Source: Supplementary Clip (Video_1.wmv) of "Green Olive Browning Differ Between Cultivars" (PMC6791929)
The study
The authors pick olives (Olea europaea) of many cultivars from the Israeli germplasm collection at the table-olive harvest stage, when fruit colour turns from green to yellow. They press the fruits to imitate injury during mechanical harvest, and compare how the cultivars respond.

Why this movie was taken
It follows a single pressed fruit over time. In the paper's standard test, a whole fruit is placed on a metal base and pressed at 3 kg with a force gauge carrying a flat, circular 8 mm pinhead, then kept at room temperature. The cultivar in the movie is not named, and the camera used for it is not stated. It is a single panel showing the outside of one fruit in natural colour on a pale background; there is no stain or fluorescent marker. It is a fast-forward time-lapse of the three hours after pressing, 432 frames (about 25 s apart if evenly spaced). There is no printed clock or scale bar.

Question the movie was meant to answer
Does the appearance of the fruit surface change after pressing, and if so where, when and how far?

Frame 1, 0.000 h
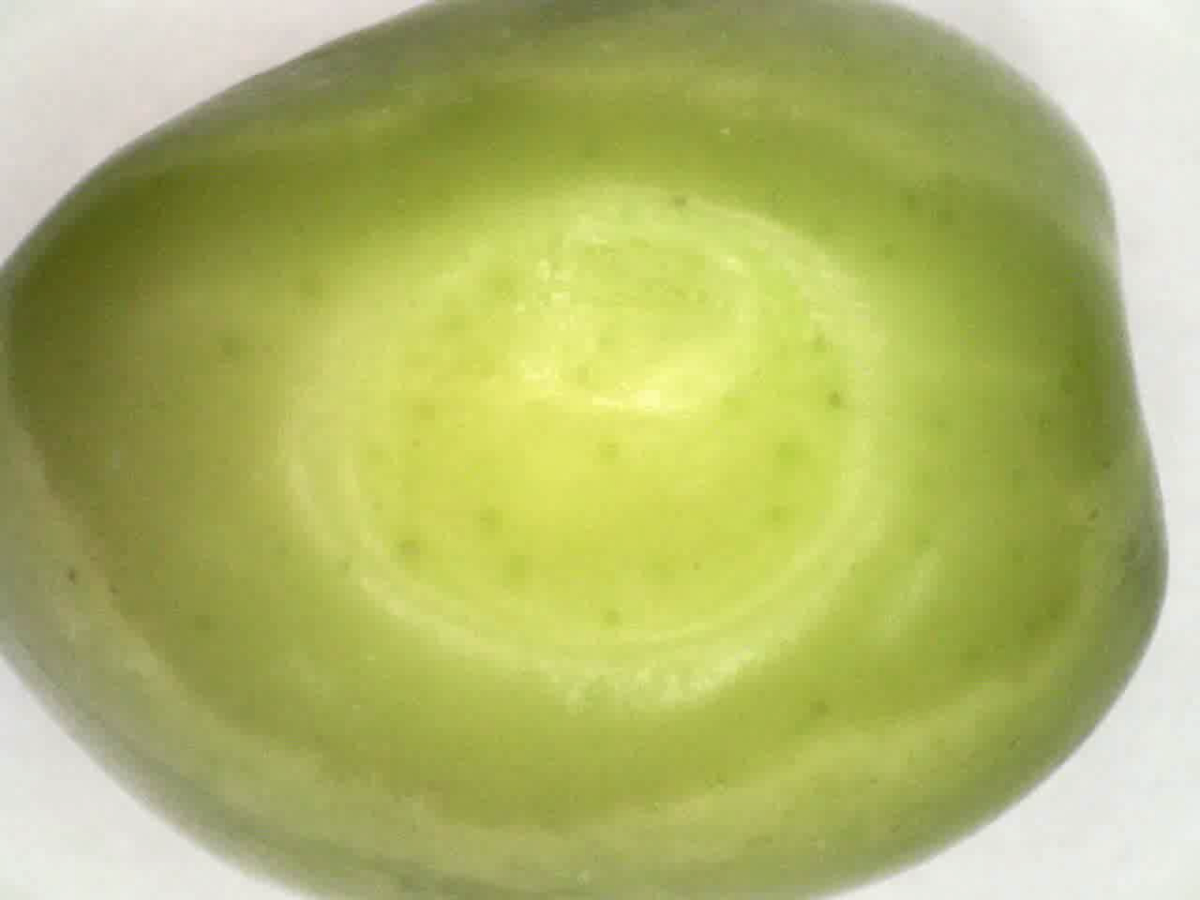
This olive is a living drupe at table-harvest stage. A waxy cuticle and a thin epidermis cover the fleshy mesocarp, which surrounds the stone. The skin still looks chlorophyll-rich and is dotted with small darker specks, probably lenticels, the pores through which the fruit exchanges gas. As known from other work, phenolics sit in the vacuole while polyphenol oxidase is normally in chloroplasts (PMC10525835), and β-glucosidases that attack oleuropein were found in chloroplasts and oil droplets of green olive mesocarp (PMC5682033).

Pressing tests that separation. If the load ruptures mesocarp cells, substrate, enzyme and oxygen can meet, and phenolics would be oxidised to quinones that polymerise into brown pigment. How fast and how far browning goes should depend on how many cells broke, on phenolic and enzyme levels, and on oxygen supply through the skin.

At the start, the fruit shows a rounded, ring-bordered area on its exposed face, probably the flattened pinhead imprint, although the lighting may add to the ring. The skin shows no obvious tear and no distinct brown patch, so oxidation has produced little visible pigment. The injury is already faintly outlined, however: a slightly darker green zone surrounds the imprint and ends against paler flank along an irregular edge with a notch at the broader end. Sap leaking from broken cells into the air spaces would make flesh look darker in this way, so damage probably already reaches well beyond the imprint.

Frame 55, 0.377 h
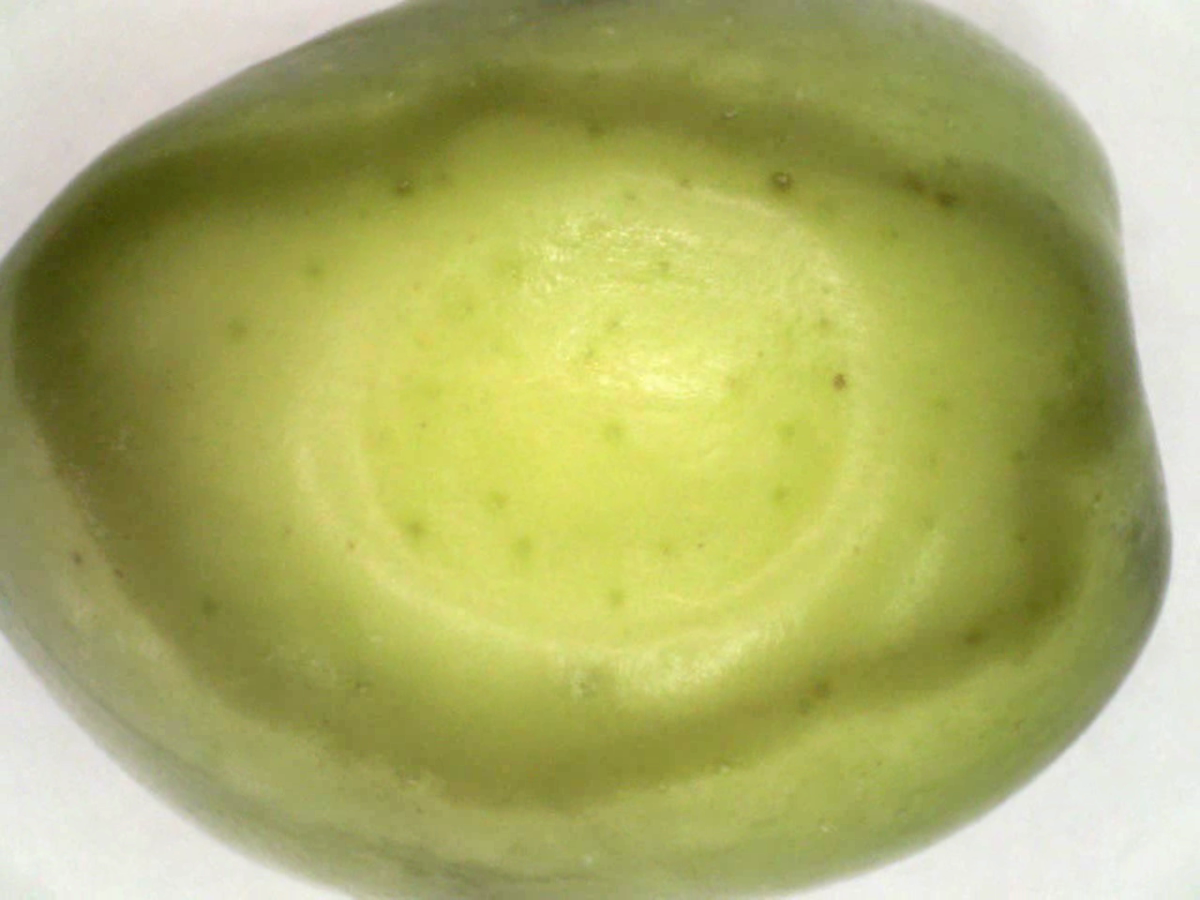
The pressed olive is beginning to brown, but along a margin rather than under the load. A dull olive-brown band sharpens steadily around the shoulder outside the imprint, following a faintly darker zone present from the start, while the pressed face stays pale yellow-green. Shading contributes to the band, but its gradual strengthening and browner tone suggest that phenolics are being oxidised in damaged mesocarp beneath the skin. The load probably sheared cells at the edge of the compressed flesh. The pale centre may have fewer broken cells, or less oxygen reaching them; the surface cannot distinguish these.

Several specks turn from green to brown, first one at the imprint's edge, then a few along the band near the broader end. This supports their being lenticels, with oxygen entering locally, although weak points torn by strain would also fit. Other specks inside the imprint remain green. Part of the imprint's rim softens, probably as the flesh recovers elastically or fluid redistributes.

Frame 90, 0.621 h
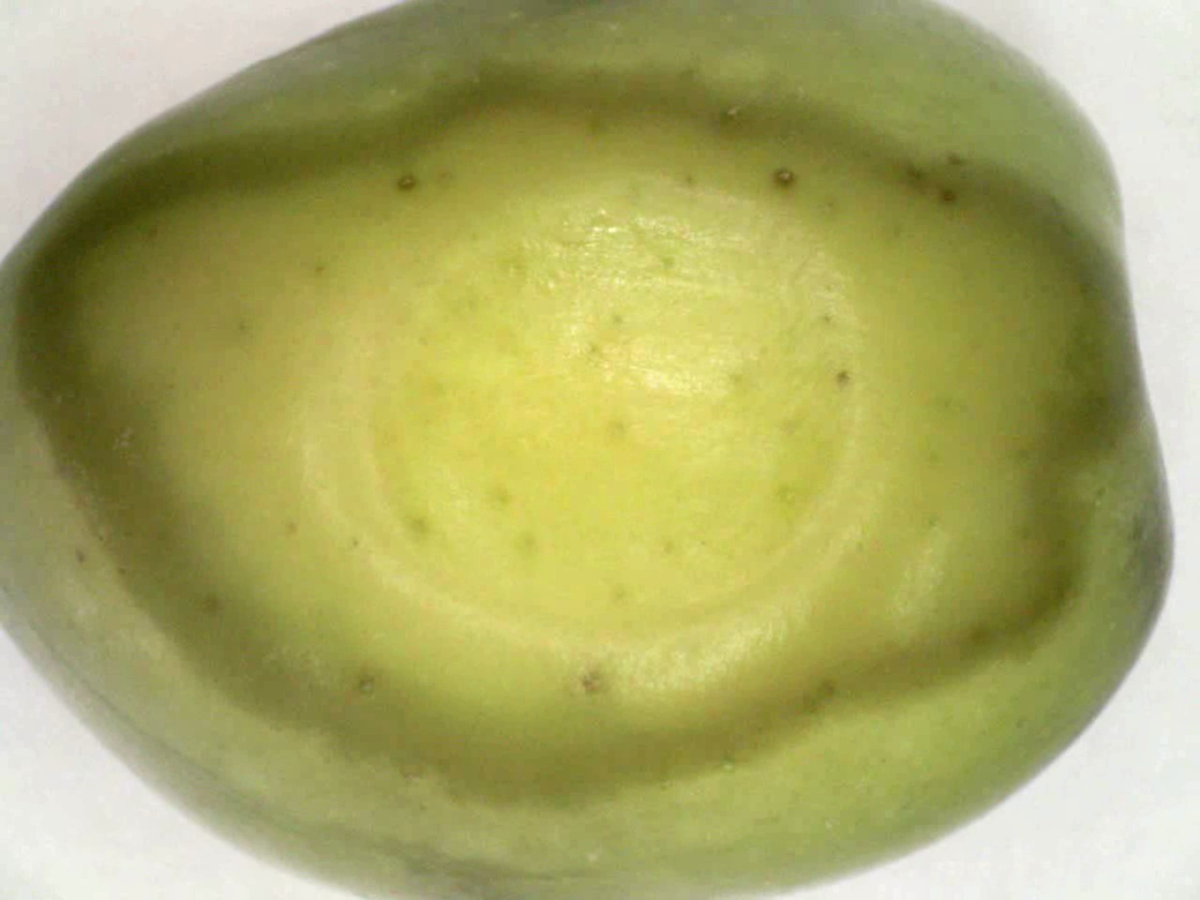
The olive's browning reaction is no longer confined to the margin: over about 15 minutes it advances mainly inside it. The imprint and the flesh toward the broader end lose more brightness and more green than the shoulder band does, drifting from yellow-green toward dull yellow-tan. Toward the narrower end the flesh also loses green but hardly darkens. Because the flank keeps its colour, a camera shift alone is unlikely. Early quinone products could be accumulating thinly there; acid leaking from vacuoles could also be converting chlorophyll to olive-brown pheophytin. The affected tissue therefore probably extends well beyond the pinhead's contact area and includes the centre.

The shoulder band darkens only a little further and remains olive, so its early darkness need not mean that brown pigment forms fastest there; sap-soaked flesh still holding chlorophyll, plus shading, could look the same. Its outer edge hardly moves and the flank beyond stays green. This fits oxidation of cells broken at pressing better than death spreading into healthy neighbours.

More probable lenticels brown along the lower margin, consistent with local oxygen entry or torn weak points, while most green specks within the imprint keep their contrast.

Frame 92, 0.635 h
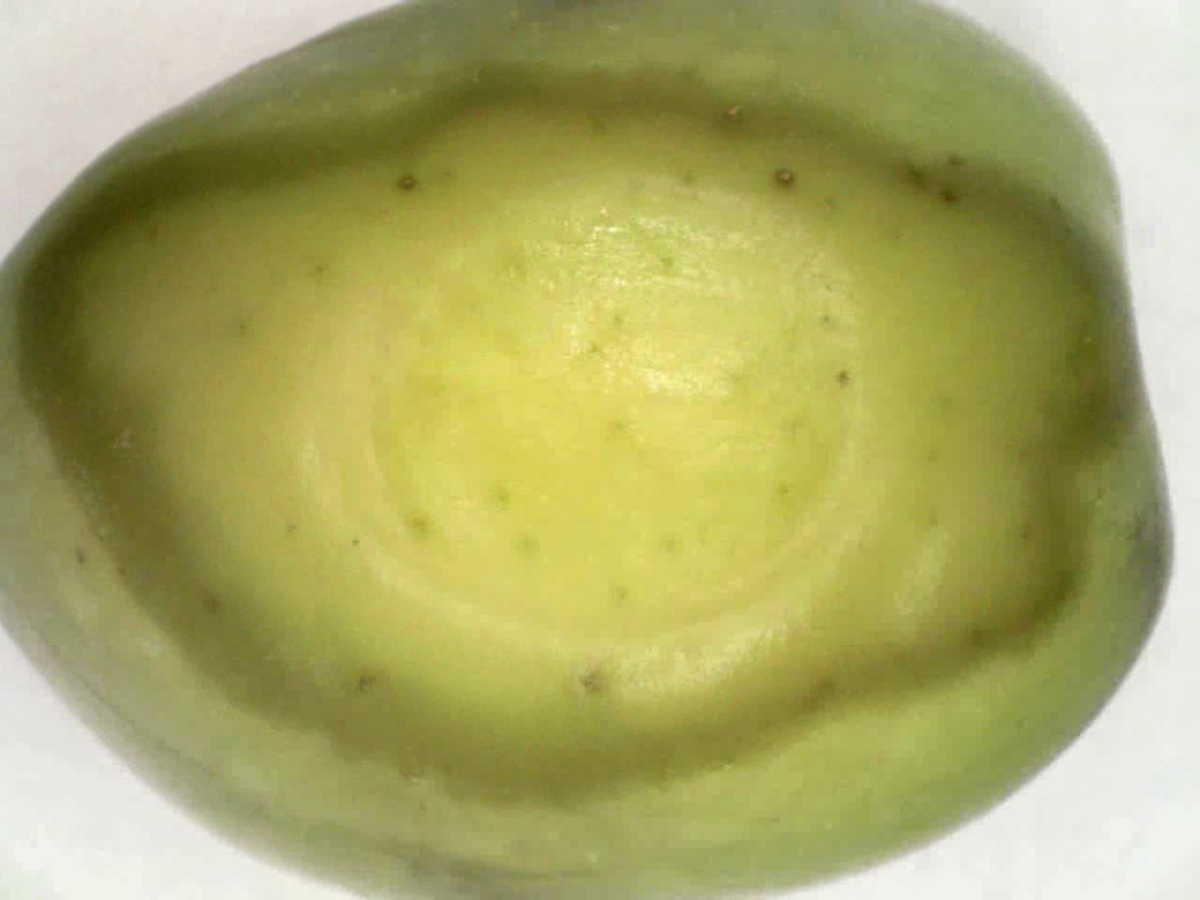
The olive does not visibly advance its browning over these 50 or so seconds. The shoulder band keeps its outline, including the sharp bend near the broader end, and the flank outside it stays green. A brief darkening of the band midway also dims the skin and background and then reverses, so it is an exposure change rather than a burst of pigment.

This steadiness fits pigment building up over many minutes, probably limited by enzyme activity and by how fast oxygen reaches the broken mesocarp. The interval is too short to tell whether the reaction is slowing, or to rule out slow spread into neighbouring cells.

The browned specks along the margin persist, and remain good evidence for local oxidation at probable lenticels.

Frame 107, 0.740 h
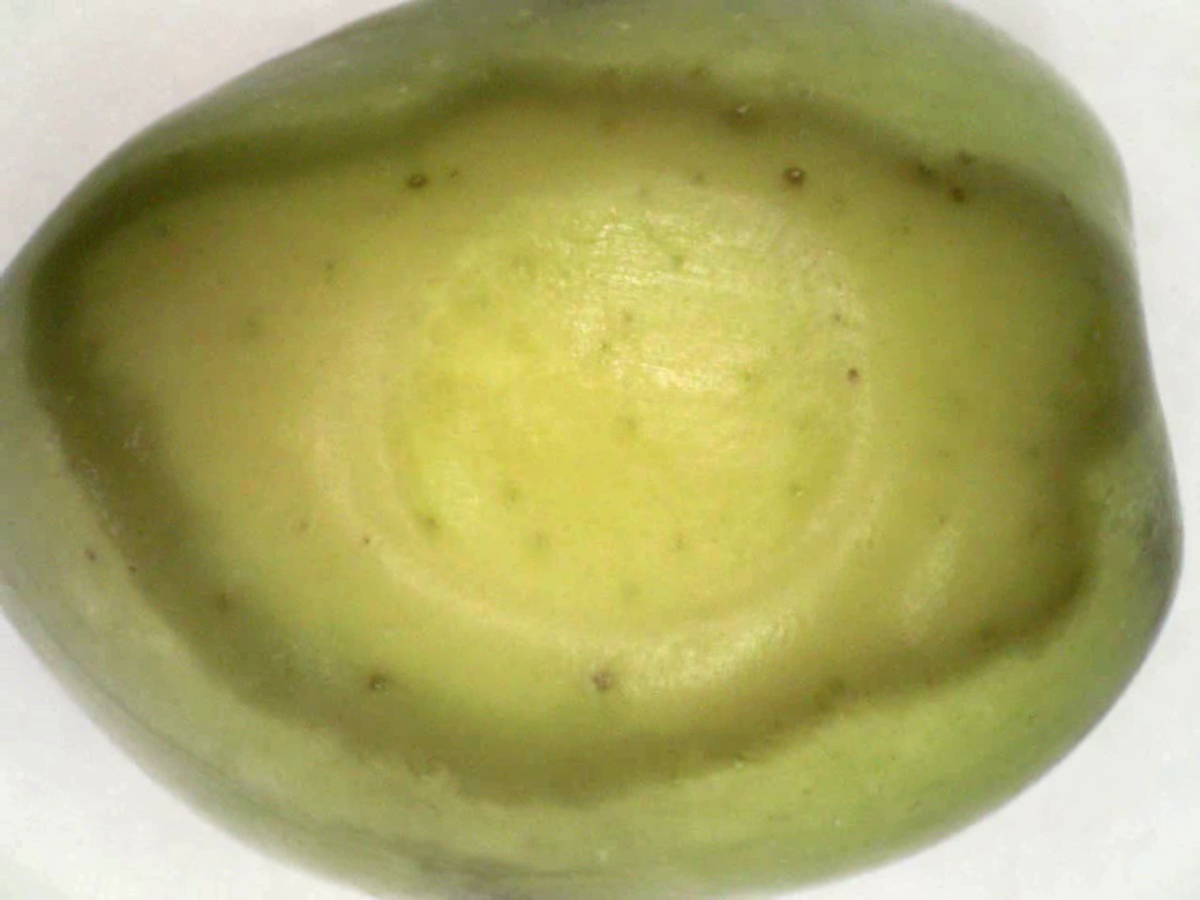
The olive's browning is filling in behind its margin rather than pushing outward. Over about six minutes, the flesh between the imprint and the shoulder band grows duller and more olive-tan, most clearly toward the broader end, so the band's inner edge blends into it. The imprint's centre remains the yellowest area and the flank outside stays green. The band's outer edge keeps its place relative to the specks, once a slight drift of the whole fruit is allowed for.

This gradual change supports slow pigment build-up in a bruise whose limits were set largely at pressing. Cells inside the band were probably broken too, but began to brown later, perhaps because less oxygen reached them. Pigment precursors diffusing inward from the margin, or chlorophyll turning to pheophytin, could give the same look.

The browned probable lenticels stay dark, while several specks in the imprint remain green, so local oxidation is still uneven even within the pressed skin.

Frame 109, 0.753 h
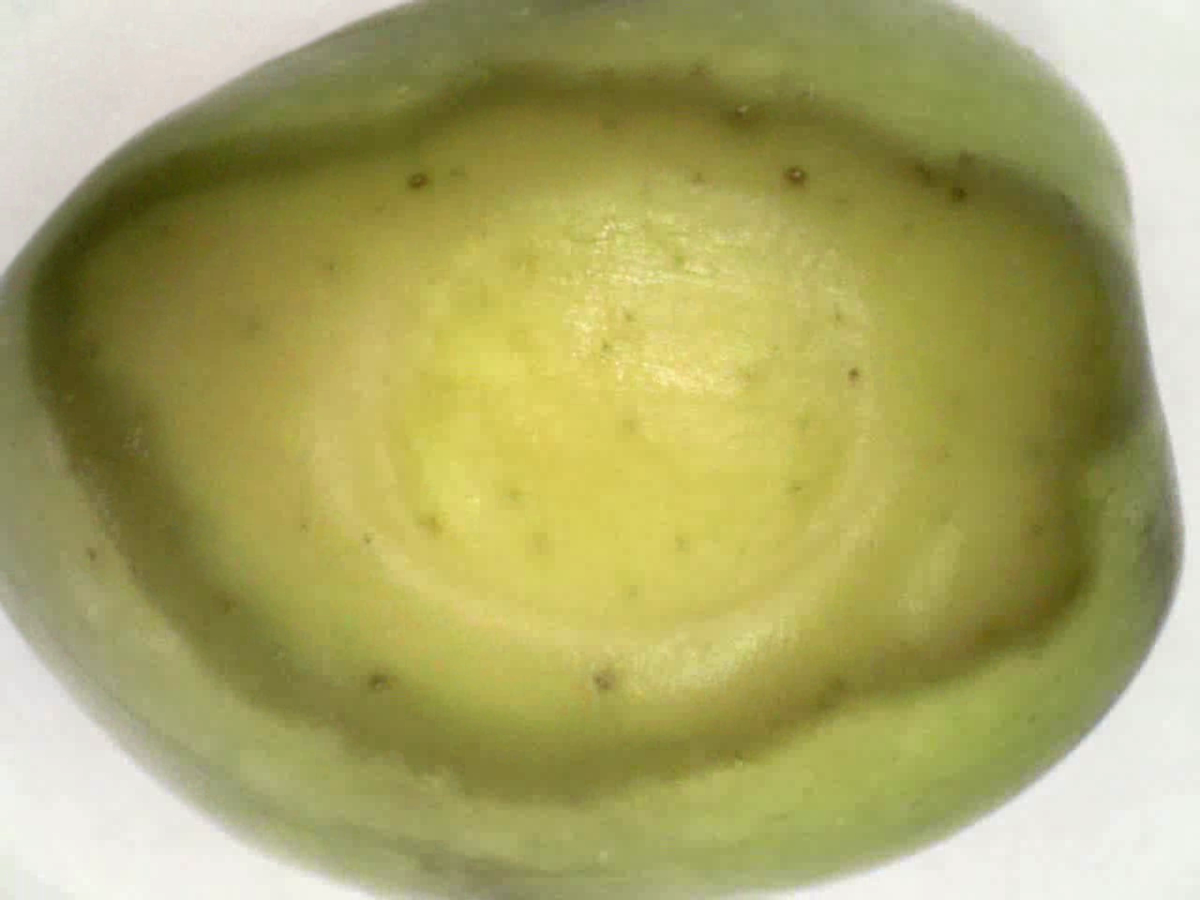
The olive's bruise does not visibly advance over these 50 or so seconds. The shoulder band keeps its outline, including the notch at the broader end, where intact green flank still meets browned flesh across a narrow boundary. The band looks darker and browner midway, but the skin and background dim with it and largely recover, so this is exposure rather than a burst of oxidation.

The stable boundary again gives no sign of rapid death spreading into neighbouring cells, though slow spread would not show in so short a time. Pigment is probably still forming in the broken mesocarp, too slowly to register here.

The pressed centre comes out of the dip slightly yellower and less green, and does not revert, while the flank does not share the change. A sudden loss of chlorophyll is unlikely; a slow loss of green that the compressed colour shows only when the picture refreshes explains the step better. The larger browned specks, probably lenticels, persist, while fainter ones blur with image quality.

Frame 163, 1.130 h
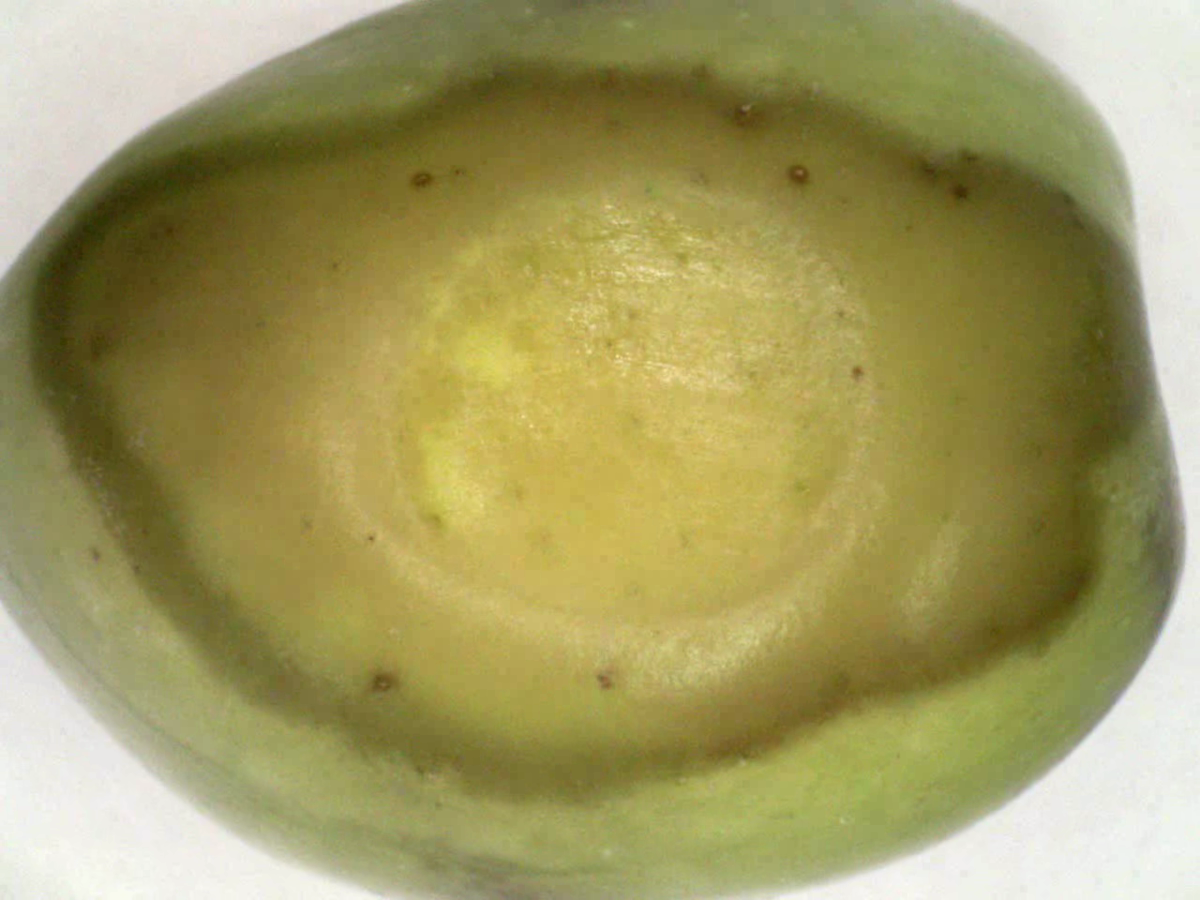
The olive is now browning across most of the pressed flesh, including under the load, as slow oxidation develops behind the margin. Over about 23 minutes, yellow-green gives way steadily to brownish tan. The flesh between the imprint and the narrower end darkens most, but the imprint's centre follows closely, losing at least as much of its green and only slightly less brightness; it looks paler because it started paler. The flank stays green and the background stays pale, so a camera shift cannot explain this. The centre's tanning weakens the idea that it was largely spared: cells there probably broke too, but had less oxygen or enzyme activity at first.

The response is patchy. Flesh inside the lower shoulder loses some green but hardly darkens, and small yellow-green islands stand out at the imprint's edge facing the narrower end, perhaps where cells survived or oxygen is scarce. The band's outer edge and the notch hold their positions, so the bruise still fills within limits set at pressing rather than killing outward. One probable lenticel on the shoulder browns more distinctly, while several in the imprint remain greenish. Chlorophyll conversion to pheophytin may contribute to the colour.

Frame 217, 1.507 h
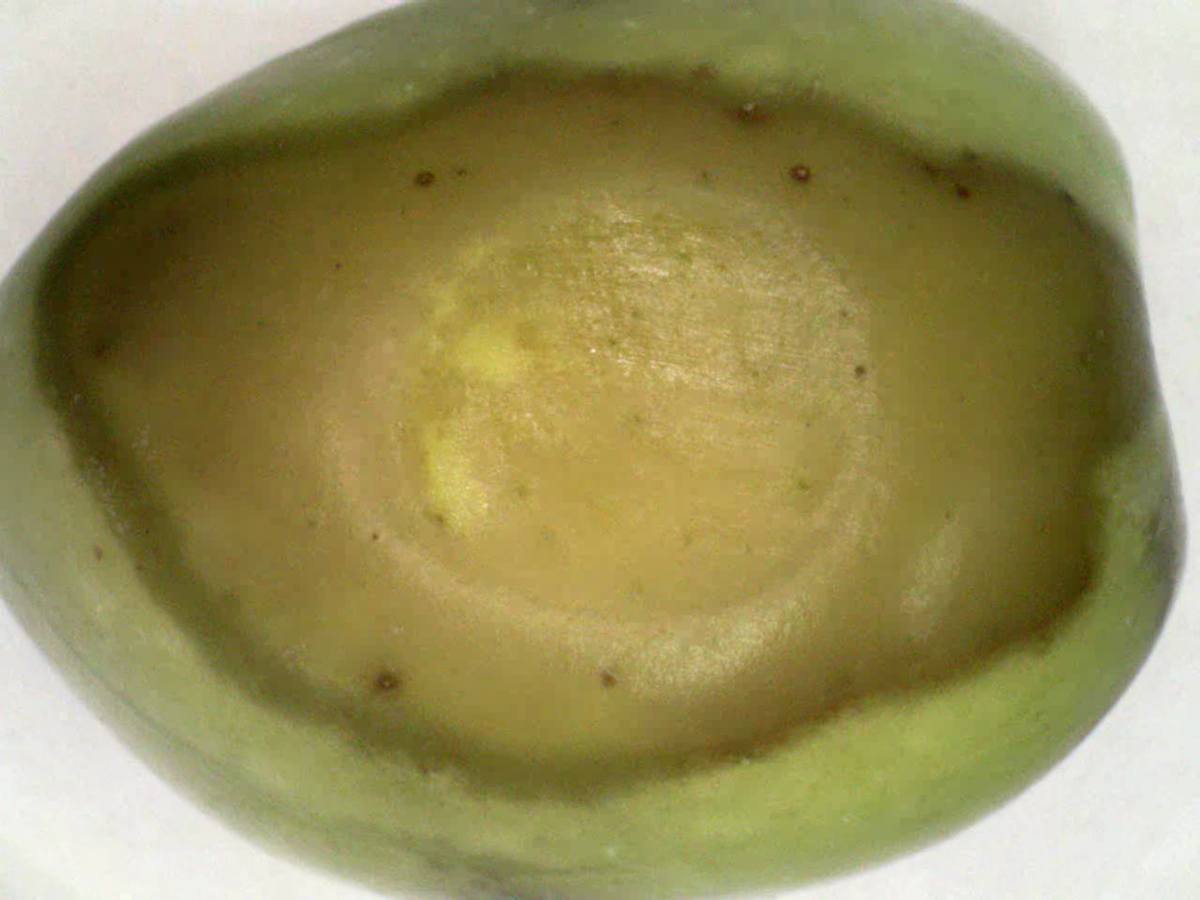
The olive keeps oxidising its bruised flesh, and pigment is now building fastest at the narrower end. There the tan between imprint and shoulder deepens steadily to dark brown over about 23 minutes, while the imprint dulls somewhat more slowly. A yellow-green patch inside the lower shoulder also turns tan, so tissue that lagged is catching up, probably because its cells were broken but had less oxygen, substrate or enzyme activity.

The small islands at the imprint's edge dull less than the imprint around them, so they stay yellow-green and contrast more sharply with their surroundings. Their persistence suggests surviving cells or flesh poorly supplied with oxygen; colour alone cannot separate these.

The outer boundary and notch hold and the flank stays green, again with no sign of death spreading outward. Near the narrower end, the outermost rim remains dark olive-green while flesh behind it browns, which fits fluid-soaked tissue still holding chlorophyll, with shading adding to its darkness.

